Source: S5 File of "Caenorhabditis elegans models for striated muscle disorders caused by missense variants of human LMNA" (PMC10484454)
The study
The authors use CRISPR-Cas9 to put human lamin A/C missense variants into lmn-1, the single lamin gene of the nematode C. elegans, and test viability, swimming, and nuclear migration and shape.

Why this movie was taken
It is an example from the swimming assay. By its caption, the animals are homozygous lmn-1(L535P), modelling human LMNA p.L530P, a variant linked to disease of skeletal and cardiac muscle. No genotype is printed in the frames, so the identification rests on the caption and file order. In the assay, 8-10 L4 larvae on a plate flooded with M9 buffer are filmed through a microscope eyepiece with a smartphone, at 30 frames per second for 30 s. There is no fluorescent marker: the video was background-subtracted and binarized, so worms are white on black. Grey text beside each animal, from the Fiji wrMTrck plugin, gives its track number and its body-bend count (b). Single panel; no scale bar or clock.

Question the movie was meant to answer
How do animals carrying this lamin variant swim, and how much does swimming vary between individuals?

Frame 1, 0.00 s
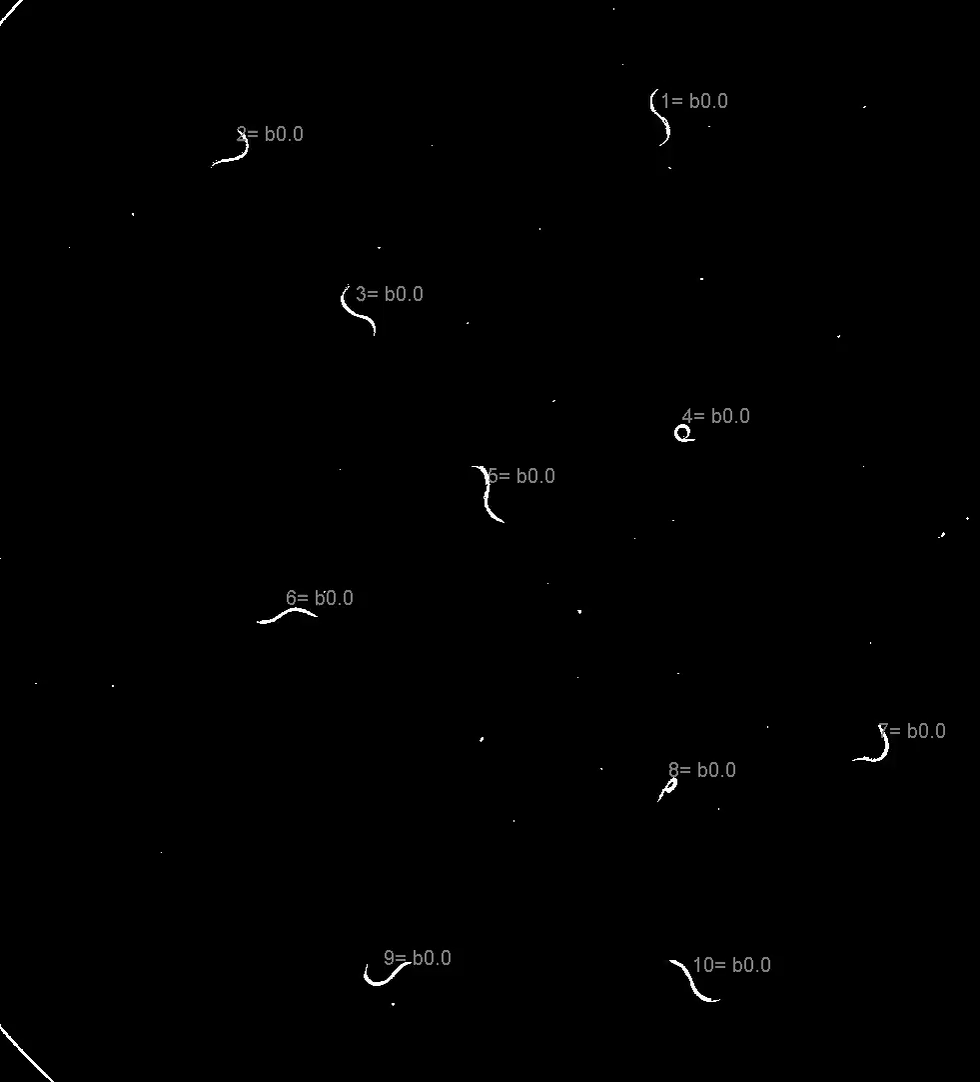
Each of these ten L4 larvae swims with four quadrants of striated body-wall muscle, attached through the epidermis to an elastic cuticle that works against internal pressure. Cholinergic motor neurons contract the dorsal or ventral muscle while GABAergic neurons relax the opposite side, and the bend travels along the body. In other work, wild-type worms in liquid thrash with shallow-curvature, C-like bends at roughly two cycles per second.

LMN-1, the only nematode lamin, lines the nuclear envelope in nearly all cells, supporting nuclear shape, chromatin anchoring and links to the cytoskeleton. A faulty lamina could weaken muscle nuclei under contractile strain or misregulate muscle genes. If this plate is the variant strain, as its caption says, neurons and epidermis carry the variant too, so swimming tests the whole motor system rather than muscle alone.

At this instant every animal holds a bend, so all have asymmetric dorsal-ventral muscle shortening, or at least a retained curve. Most are C- or S-shaped; worm 6 is only gently curved, whereas worm 4 is closed into a ring and worm 8 is folded into a loop. Those two may be caught in a deep bend or be coiling persistently; one posture cannot distinguish these. All bend counts are zero because tracking is just starting, so they do not indicate paralysis.

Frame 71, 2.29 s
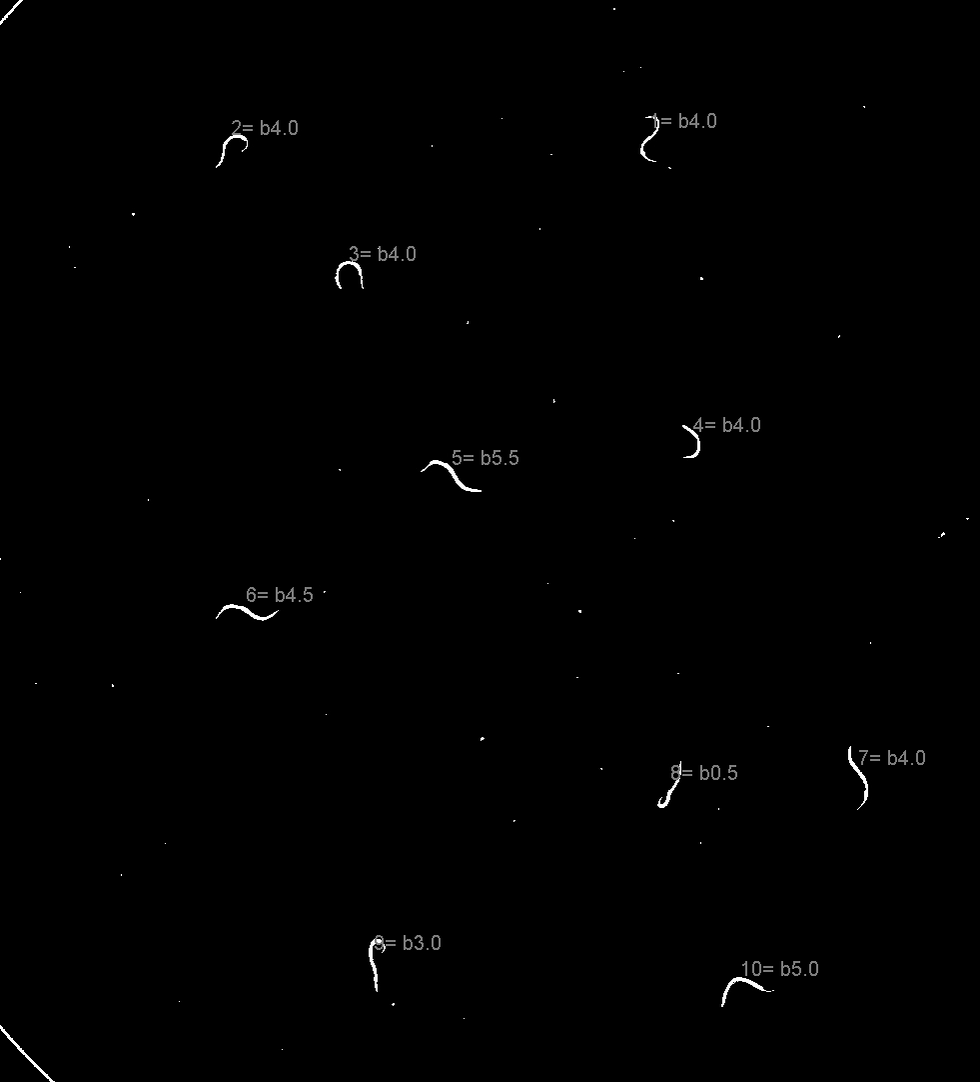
Nine larvae are alternating dorsal and ventral contraction rhythmically, so their motor circuit and body-wall muscle can sustain repeated cycles. Their counts reach 3.0-5.5 in 2.29 s, about 1.3-2.4 per second. If each count is a full cycle, most are near the wild-type rate cited earlier, giving no sign here of gross weakness.

Worm 4 had opened from its ring by 0.39 s and kept bending, while worms 2 and 9 curl tightly and reopen; these are transient deep bends rather than persistent coiling. Worms 5 and 6 keep shallower waves and each advance about half a body length.

Worm 8 differs: it stays folded through 1.15 s, has extended by 1.54 s and then hooks one end, reaching only 0.5. Its muscle can evidently hold shortening and release, so poor alternation or a prolonged turn is as plausible as muscle weakness, though a folded silhouette may hide bends. With a shared genotype, this spread suggests variable expressivity or momentary behavioural state.

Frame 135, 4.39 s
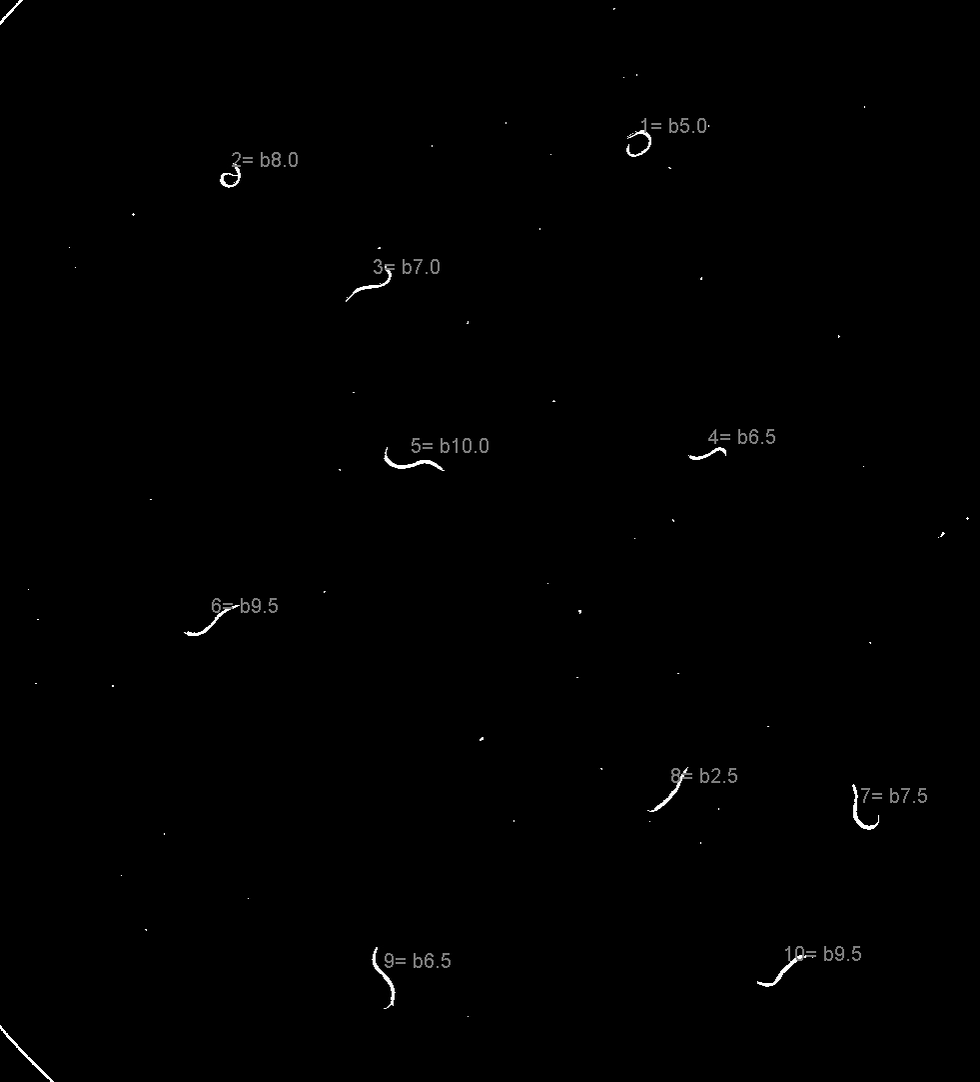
Bending rate shifts within individual larvae, so part of the spread probably reflects changing motor state rather than fixed muscle capacity. Worm 8 comes out of its near-stall, alternating hooked, S-shaped and gently curved postures and adding 2.0 counts, about 1 per second. This weakens the idea that its muscle is simply too weak, although it still makes little headway.

Worm 1 slows from about 1.7 to 0.5 counts per second as it curls tightly, opens to a hook by 4.03 s and closes again by 4.39 s. Its muscle can still bend the body strongly, so excess one-sided drive, poor reciprocal inhibition or repeated turning could explain the slowing, though a ring may also hide bends from the tracker. Worms 3, 4 and 9 leave rings within about 0.4 s.

Worms 5, 6 and 10 sustain 2.1-2.4 counts per second with open waves and advance roughly half a body length, showing no early fatigue.

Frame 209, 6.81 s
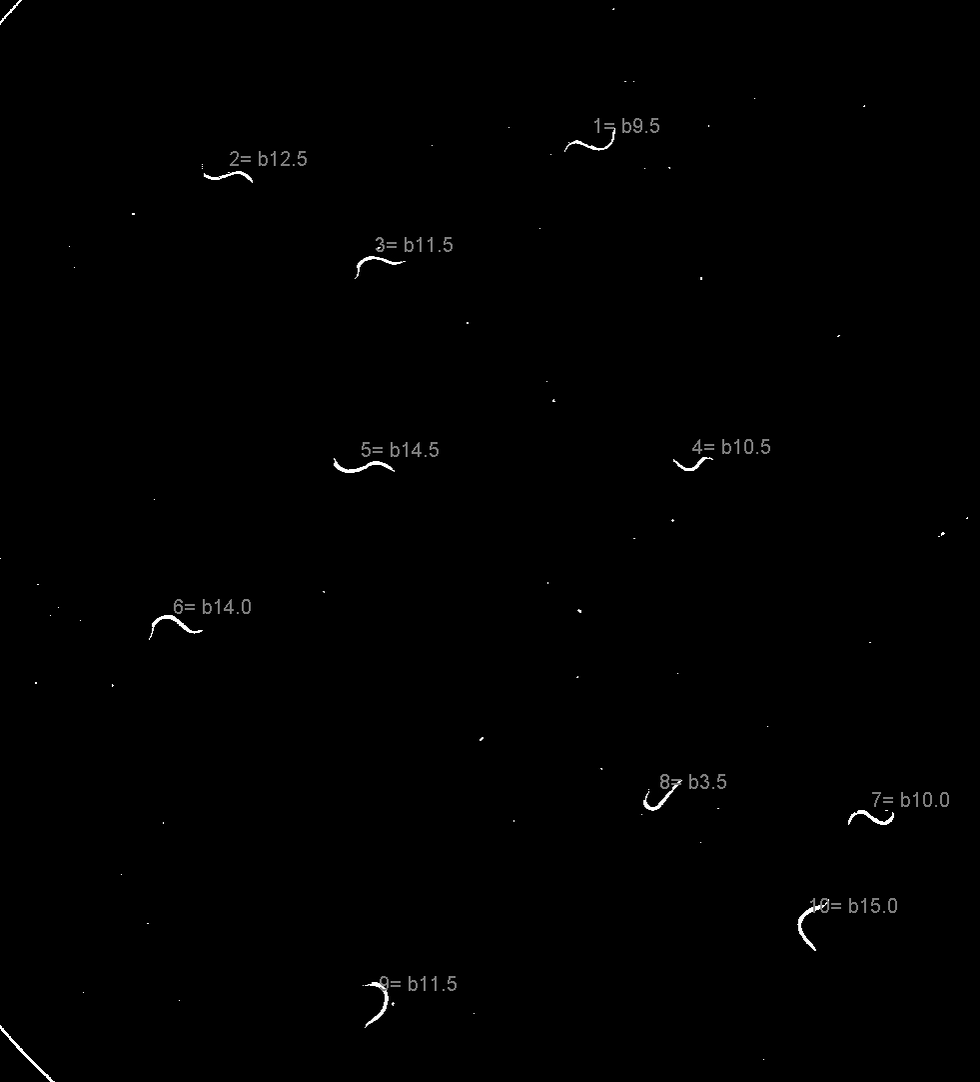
Worm 1's motor circuit returns to regular alternation: it uncoils by about 4.6 s, curls tightly once more at 4.9-5.0 s, then passes through open C- and S-shaped bends, averaging 1.9 counts per second and advancing about two-thirds of a body length. Its earlier slowing was therefore a reversible state, not muscle exhaustion.

Worm 8's recovery was only brief. It stays hooked from 4.78 to 5.60 s with no added count, extends into a shallow S by 5.99 s, then hooks again, adding just 1.0 in 2.42 s. The hook seems to recur at the same end, so a biased or poorly alternating drive is a good guess, though prolonged muscle shortening or slow relaxation remains possible. Worm 7 also cycles slowly, about 1 per second, but alternates clearly.

The other larvae reach 1.7-2.3 counts per second. Worm 3 matches worm 5's count yet rings repeatedly and ends only about a quarter of a body length away, while worm 5 advances about 0.6. Rhythm alone does not give displacement, which probably depends on how bends propagate and how often the larva turns. Worms 6 and 10 also curl deeply and reopen, so deep bending is not confined to slow swimmers.

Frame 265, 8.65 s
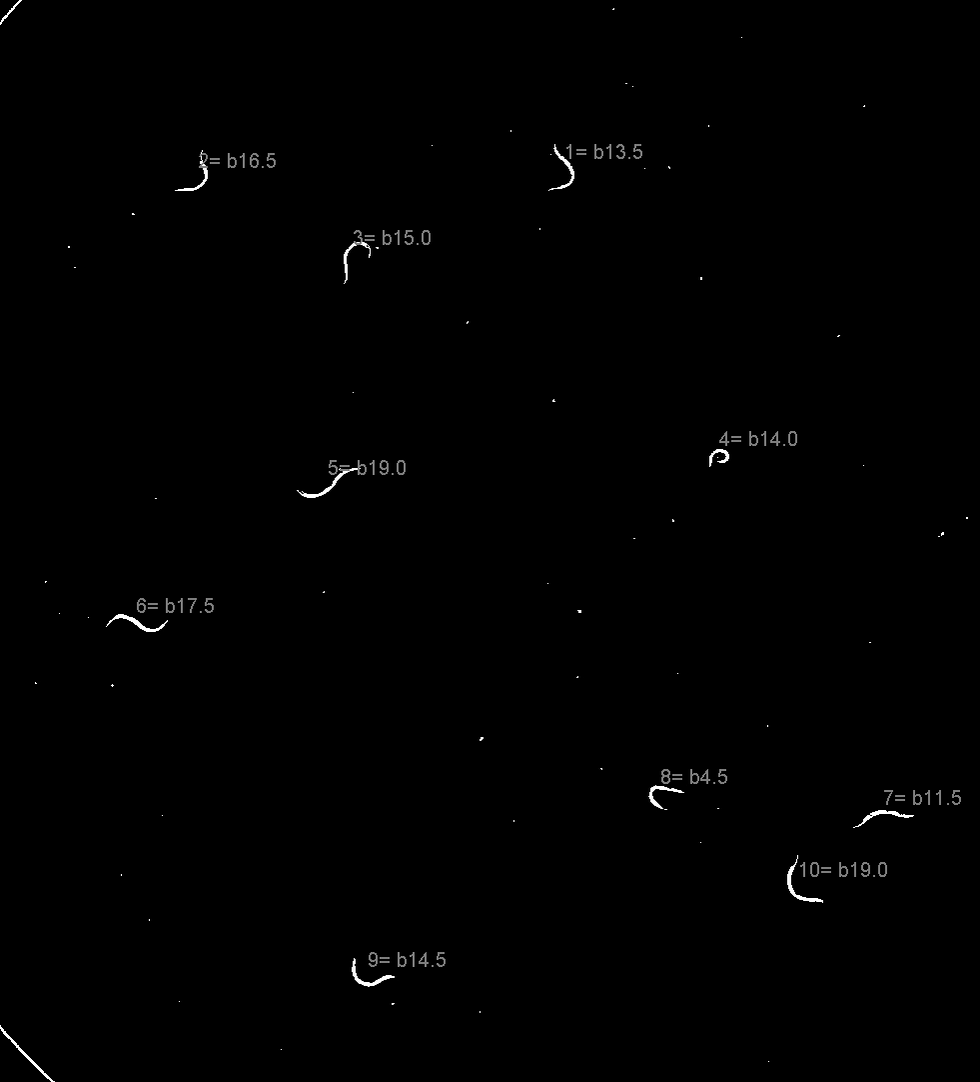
Worm 7's motor system makes a deep turn, probably rolls, and then pauses. It coils one end tightly through about 7.0-7.4 s and opens to a shallow curve by 7.73 s, so its muscle releases a deep bend quickly, which argues against contracture. Its silhouette then shrinks to a straight bar less than half its usual length at 8.12 s and regains nearly full length by 8.3 s. Body-wall muscle cannot shorten a worm that much, so the larva has probably rolled and is bending toward or away from the viewer. In other work, about a third of wild-type adult swimmers intersperse rolls with ordinary bends (PMC12593005). From about 8.4 to 8.85 s it holds one gentle arch almost unchanged, a brief pause in alternating drive. Its 1.5 counts in 1.84 s (about 0.8 per second) therefore combine hidden bending and a true pause.

Worm 8 still manages about 0.5 per second, but its hooked end now curls to the opposite side from 6.81 s. If the body did not roll, both sides can contract, so slow switching fits better than the one-sided bias suggested earlier.

The other eight larvae keep cycling at 1.6-2.4 per second without fatigue. Worm 10's alternating C-bends carry it about half a body length, while worms 2 and 3 ring and reopen within about 0.3 s.

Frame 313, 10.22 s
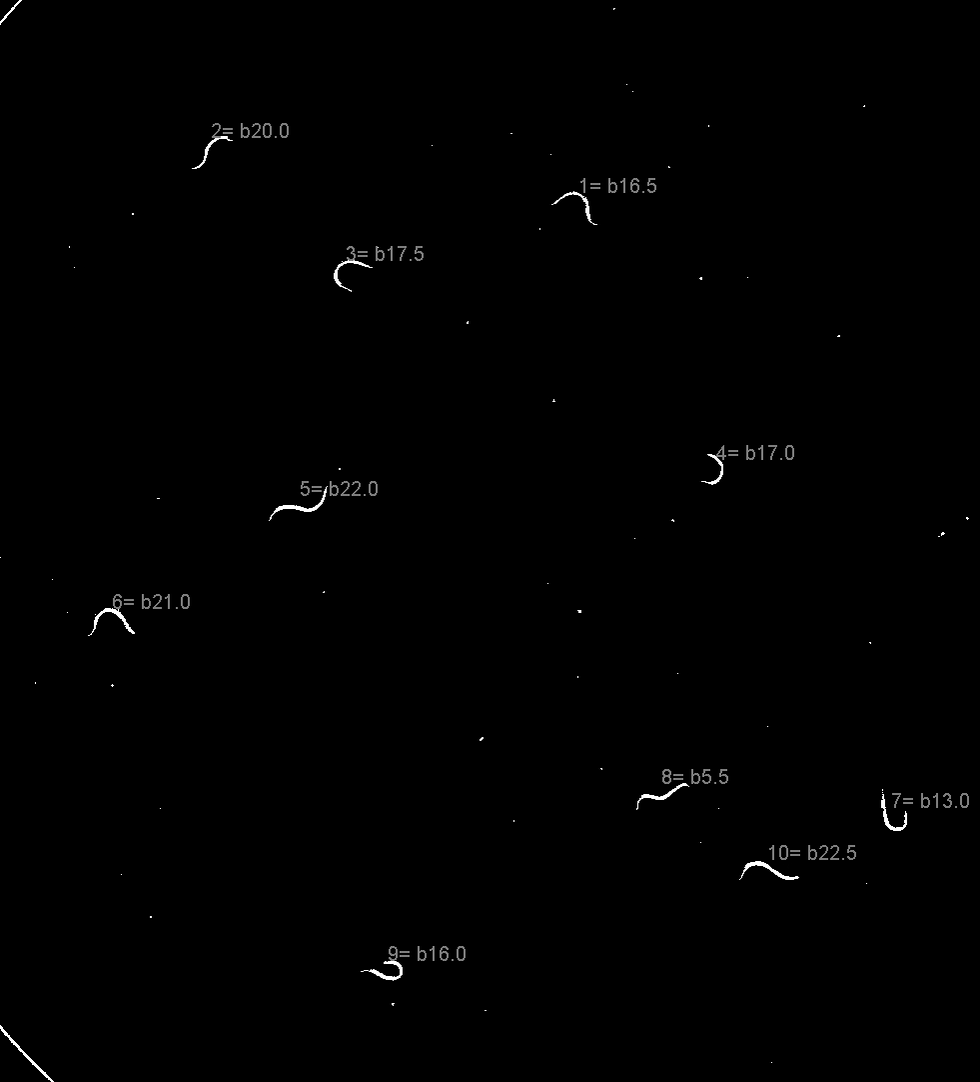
Most of these motor circuits are running full dorsal-ventral cycles at near wild-type tempo. Worm 1 reverses its C-bend each time its count rises by 0.5, and worm 5 keeps similar time, so one count is indeed about one complete cycle. Worms 1-6 and 10 therefore reach 1.6-2.2 cycles per second, and worm 10 travels about half a body length.

Worm 9 stalls abruptly. After alternating at about 1.9 per second, it coils by 9.43 s and stays closed through 10.15 s without a count, then opens to a hook. This outlasts most earlier rings; a prolonged turn or delayed dorsal-ventral switching is likely, although its coil may hide small bends.

Worm 7 leaves its held arch at about 8.9 s, regains deep bends on alternating sides and reorients its body, so its pause left no lasting weakness. Worm 8 releases its hook by about 9.17 s, but then makes only shallow waves (0.6 per second) and barely moves, so weak or poorly timed drive remains possible, as does reduced muscle output.

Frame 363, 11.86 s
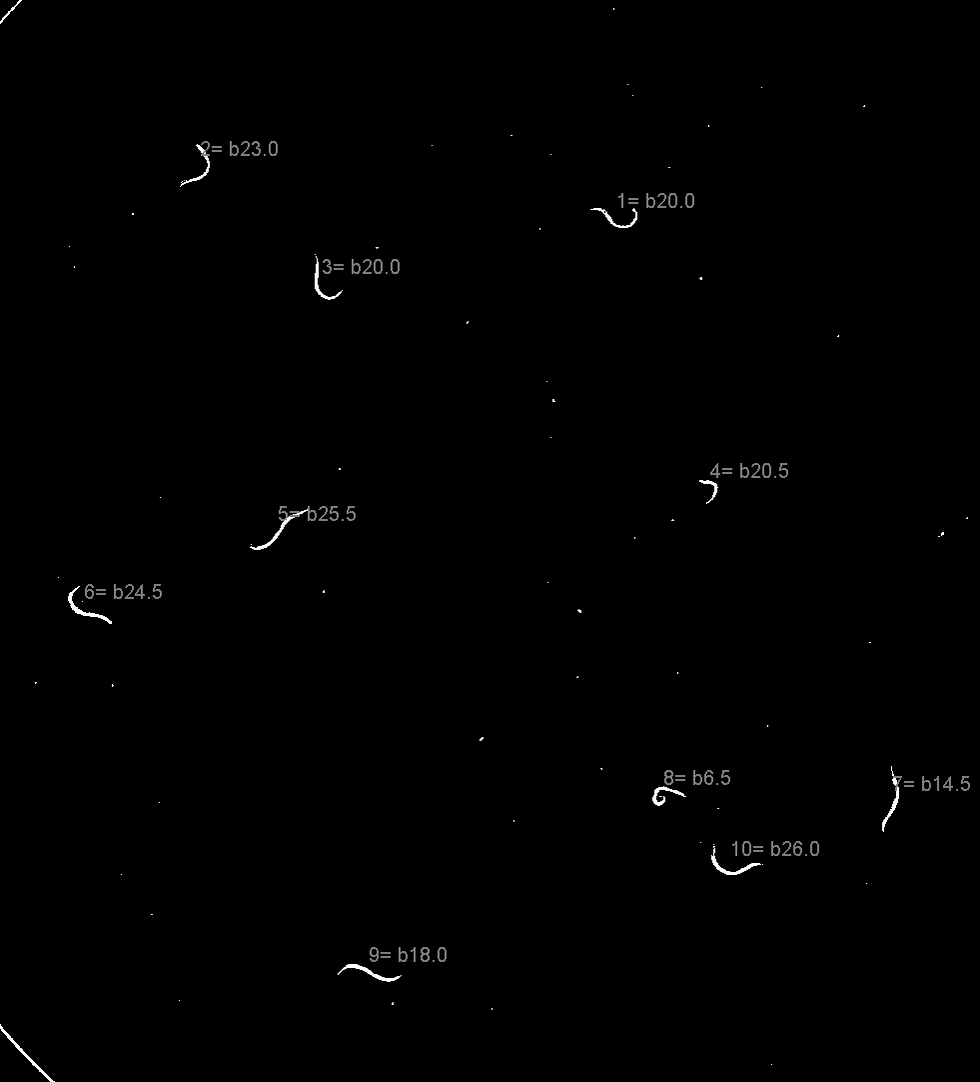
Worm 8's motor circuit falls back into one-sided drive. From its shallow wave, one end begins to hook by 11.04 s and winds into a tight spiral by 11.86 s, with no added count after 11.30 s. Such tight curling weakens reduced muscle output as the explanation for its shallow waves; delayed release of the opposing side is more likely, although slow muscle relaxation remains possible.

Worm 9's stall lifts only slowly: it stretches into an S that barely changes until about 10.9 s, hooks until about 11.27 s, then makes open waves (1.2 counts per second overall). Worm 7 closes into a ring, reopens to a bend on the other side and coils again, at about 0.9 per second, so deep turns again slow its rhythm.

Worm 4 looks short and nearly straight at 11.04-11.30 s, yet its count climbs at 2.1 per second. It has probably rolled, as worm 7 seemed to do earlier, so dorsal-ventral bends point partly toward the viewer. Worms 1, 5, 6 and 10 also sustain 2.1, still without fatigue.

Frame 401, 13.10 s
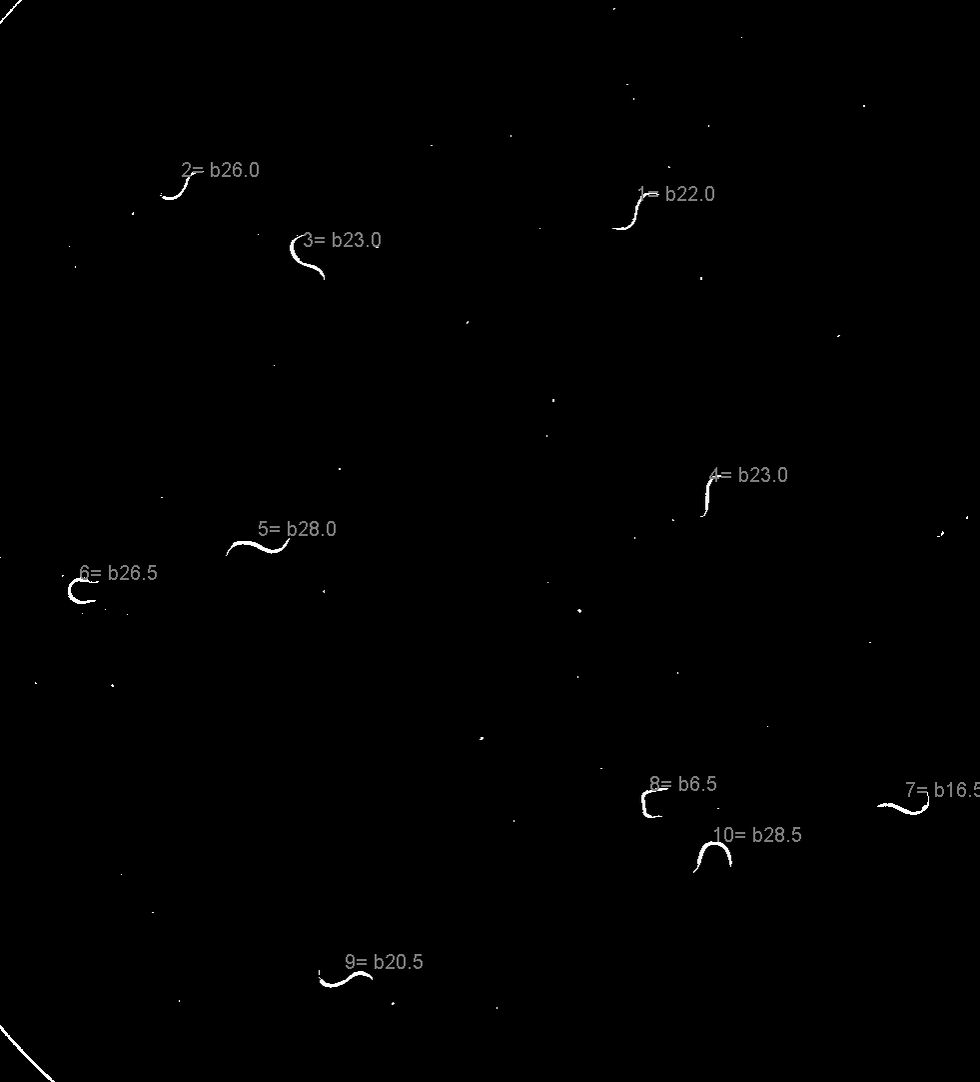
Worm 8's motor circuit fails to switch sides, although its muscle does release tension. It keeps its spiral through 12.05 s, loosens to an open hook by 12.28 s, then stays C-shaped and concave on the same side to 13.10 s, with its count fixed at 6.5. Unwinding within about 0.2 s weakens slow muscle relaxation as the main cause. More likely the opposing motor neurons do not take over, or one side keeps residual drive; a long voluntary turn cannot be excluded.

Worms 7 and 9 recover their rhythm. Worm 7 leaves a deep bend at 12.28 s and alternates at about 1.6 cycles per second over the interval, while worm 9 returns to 2.0, so their slow spells were reversible.

Worm 3 now makes open bends that reverse roughly every 0.2 s, at 2.4 per second, without ringing, and advances almost half a body length. The other larvae hold 1.6-2.4, still without clear fatigue.

